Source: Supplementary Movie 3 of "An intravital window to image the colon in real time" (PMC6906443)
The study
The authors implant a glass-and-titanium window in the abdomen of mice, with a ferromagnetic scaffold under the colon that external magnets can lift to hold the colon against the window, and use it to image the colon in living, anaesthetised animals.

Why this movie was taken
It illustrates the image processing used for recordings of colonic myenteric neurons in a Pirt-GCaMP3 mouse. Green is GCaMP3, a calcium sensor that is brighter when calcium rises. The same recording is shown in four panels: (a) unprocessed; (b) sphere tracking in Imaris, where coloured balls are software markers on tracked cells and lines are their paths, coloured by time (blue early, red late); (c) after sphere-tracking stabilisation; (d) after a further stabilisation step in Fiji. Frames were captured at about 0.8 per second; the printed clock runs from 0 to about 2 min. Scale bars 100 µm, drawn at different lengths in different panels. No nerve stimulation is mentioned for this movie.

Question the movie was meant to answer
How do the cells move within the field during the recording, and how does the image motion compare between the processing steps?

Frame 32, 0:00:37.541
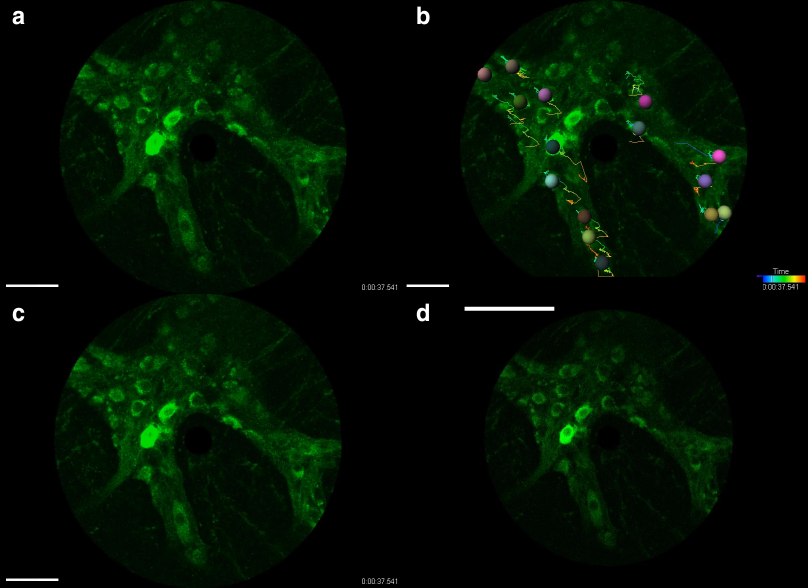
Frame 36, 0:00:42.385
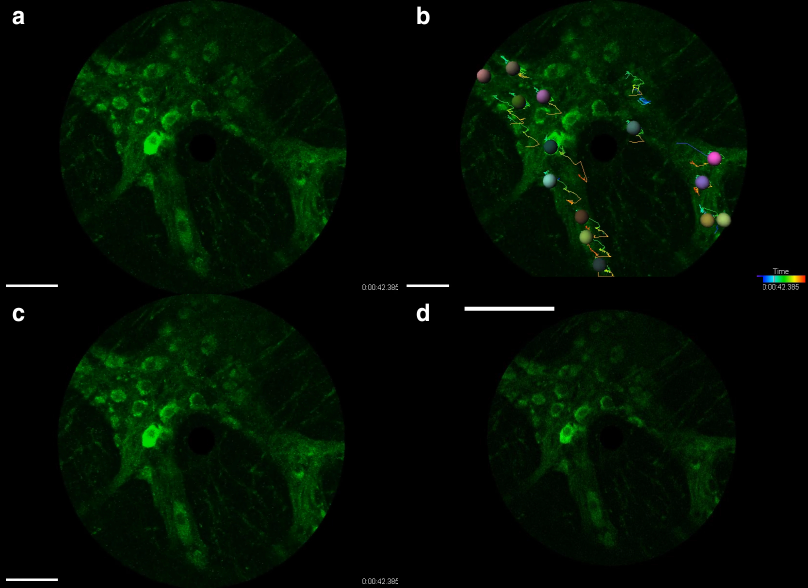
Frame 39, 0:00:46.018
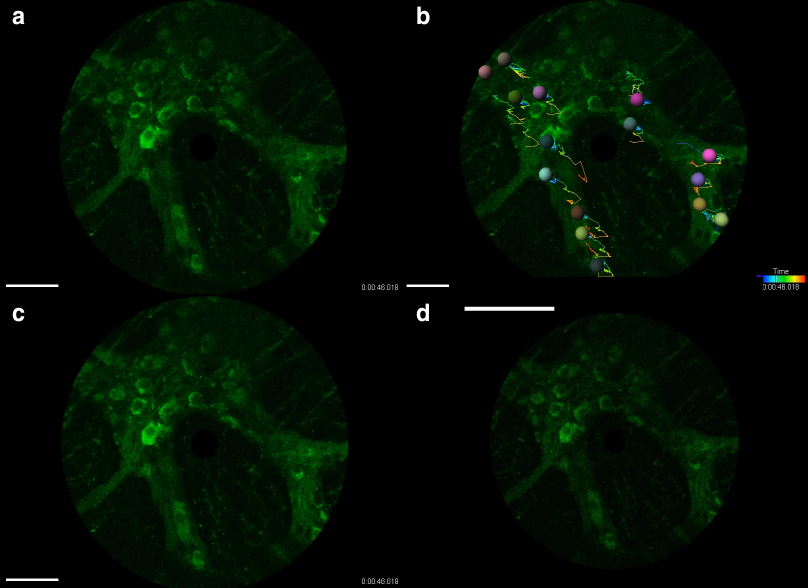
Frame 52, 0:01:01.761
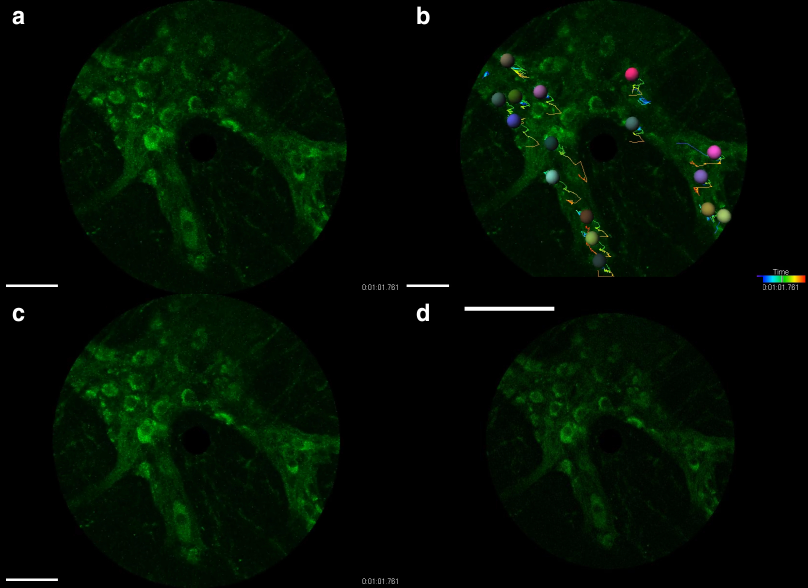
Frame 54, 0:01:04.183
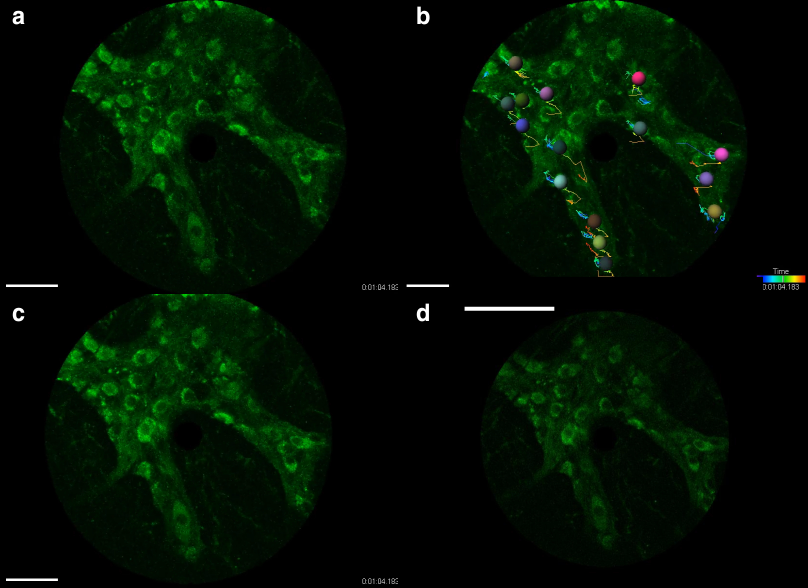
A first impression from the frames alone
One neuron, without stimulation, shows two calcium rises about 40 s apart with similar onsets but very different recoveries. Frames: GCaMP3 rises near 0:34-0:35 and is back near its earlier level by about 0:50. It rises again at about 1:16-1:19 and declines until the end, almost 40 s later. Established: GCaMP3 decays within seconds after a short burst, so a 40 s decline implies continued calcium entry, continued firing, release from stores or slow clearance. Inference: the second event may be a sustained firing state, for example slow synaptic excitation, while the first was a burst. Two events give no rhythm, and focus and position change during both.

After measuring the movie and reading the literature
One gut neuron, a shorter and a longer calcium rise
In one recording from a live mouse colon, one nerve cell brightened twice about 42 seconds apart, first together with a neighbouring cell and gone within about 11 seconds of its peak, then without that neighbour and still well above rest 12 seconds after its peak.

The test that came out against the claim comes first. If the first calcium event were faster from its peak, it should decay faster before the image plane moves. After dividing by 22 reference regions it does not: 73% remains after five frames, against 79% in the second event. The events part only from frames 36-38, when the references themselves dim to 0.66.

What supports a difference is a later, plane-matched comparison. By frames 41-43 the cell has the same outline as during the second event, and it sits near rest: about 10% of the second event's amplitude remains 11-13 s after the first peak. At that lag the second event still has 60-64%. Half-decays are 4.5-7.9 s against 16-19 s in panel d, and event 2 is slower with 20 of 22 single reference regions, but the ratio runs from 0.05 to 9.8, so I report a direction and no size. Event 1 was clipped and was never seen at peak in the later plane.

The two rises themselves are secure. In the first, the cell rises by 95% and one neighbour by 89%, with 22 of 22 references at or below 24%. In the second, the cell rises by 83%, the neighbour by 9% and 22 of 22 references by at most 9%. The first reader missed this neighbour. The footprints of the two rises overlap by 0.61, against 0.75 within one event and 0.37 for the other cell, so one cell is likely but a second cell at another depth is not excluded.

The cause is untested. Sustained firing, slow synaptic excitation, store release and slow clearance cannot be separated at 0.8 frames per second without blockers or electrical recording. Nor can the movie exclude stimulation: the first rise starts at 34 s, inside the 30-45 s window of Fig. 4, although the legend names none and the two-minute length matches the unstimulated baselines.

The source paper uses the movie only to show tracking; its text passages, Figs 1 and 4, legends, reporting summary and review passages do not describe these events. The closest paper I opened, PMC11937701, describes ex vivo colon neurons with small transient responses before a larger, longer one. What remains new is one pair of events, in one cell, in one living mouse. No other movie available could test it. It is real activity of an ordinary kind, with a difference in duration that is likely but weakly measured.

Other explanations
1. Plane shift shortens event 1 and creates the difference (~15-20%). For: same normalised decay for the first 3-5 frames; references fall to 0.66 by frame 38. Against: in the later plane, matched to event 2, the cell is near rest at frames 41-43.
2. Two overlapping cells (~10-15%). For: outline changes oval to pentagon at frames 37-43, overlap incomplete. Against: IoU 0.61 v 0.37 for another cell; sampled positions within 2-3 px through frames 25-69.
3. Event 1 evoked by sacral nerve stimulation (~12%; compatible with two real events). For: onset ~34 s, two cells, inside the 30-45 s window of Fig 4b,f. Against: legend names none; 2-min length matches unstimulated baselines; 0.8 rather than 2.9 frames/s. Not testable from the movie.
4. Contraction or stretch drives event 1 (~15%; compatible). For: ~8 px sideways shift during frames 29-33. Against: rise starts at frame 29, before most of the shift; similar or larger shifts at 5-14 and 50-57 without an event in this cell.
5. Display clipping. Lowers event 1's recorded peak; event 2 is unclipped in panel d, so it cannot make event 2 look long.

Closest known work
Nearest: PMC11937701 (opened), ex vivo mouse colon, ChAT-GCaMP6f: long responders (86% and 65% of contraction length), transient ones (15%), and some long responders with small transient responses before the larger, longer one. Same: brief then long in one colonic myenteric neuron without stimulation. Differs: ex vivo, tied to neurogenic contractions, other sensor. Left as new: one instance in a living anaesthetised mouse, with the neighbour active only in the first event.
PMC4639702 (opened): ex vivo colon, GCaMP3; single, complex and long-duration transients during spontaneous motor complexes; long ones may be glia.
PMC9232139 (opened): slow EPSPs up to 100 s, modelled and tested by calcium imaging; a candidate mechanism only.
PMC6504831 (opened): evoked transients in mouse colon; no matching pair in passages read.
PMC6906443 (source, opened): same preparation, not mentioned.

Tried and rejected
First registration lost the field jump at frames 85-90; repaired. Panel-a footprint overlap of 0.22-0.30 included neighbour B; replaced by a cell-A window in panel d. Raw pre-shift decay as proof of a faster event 1: rejected, because normalised early decays match. A field-wide census of rises was not usable: its largest values are mostly at motion times (frames 38, 53, 86-88). A third cell seen flashing at frames 76-78 was not measured. Exact decay ratio rejected as normaliser-dependent. Lobe not interpreted in event 2, as its ROI can take in cell A. Physical sizes not used, since scale bars disagree between panels. Frames 14, 19, 40, 68, 84 treated as motion or splices.

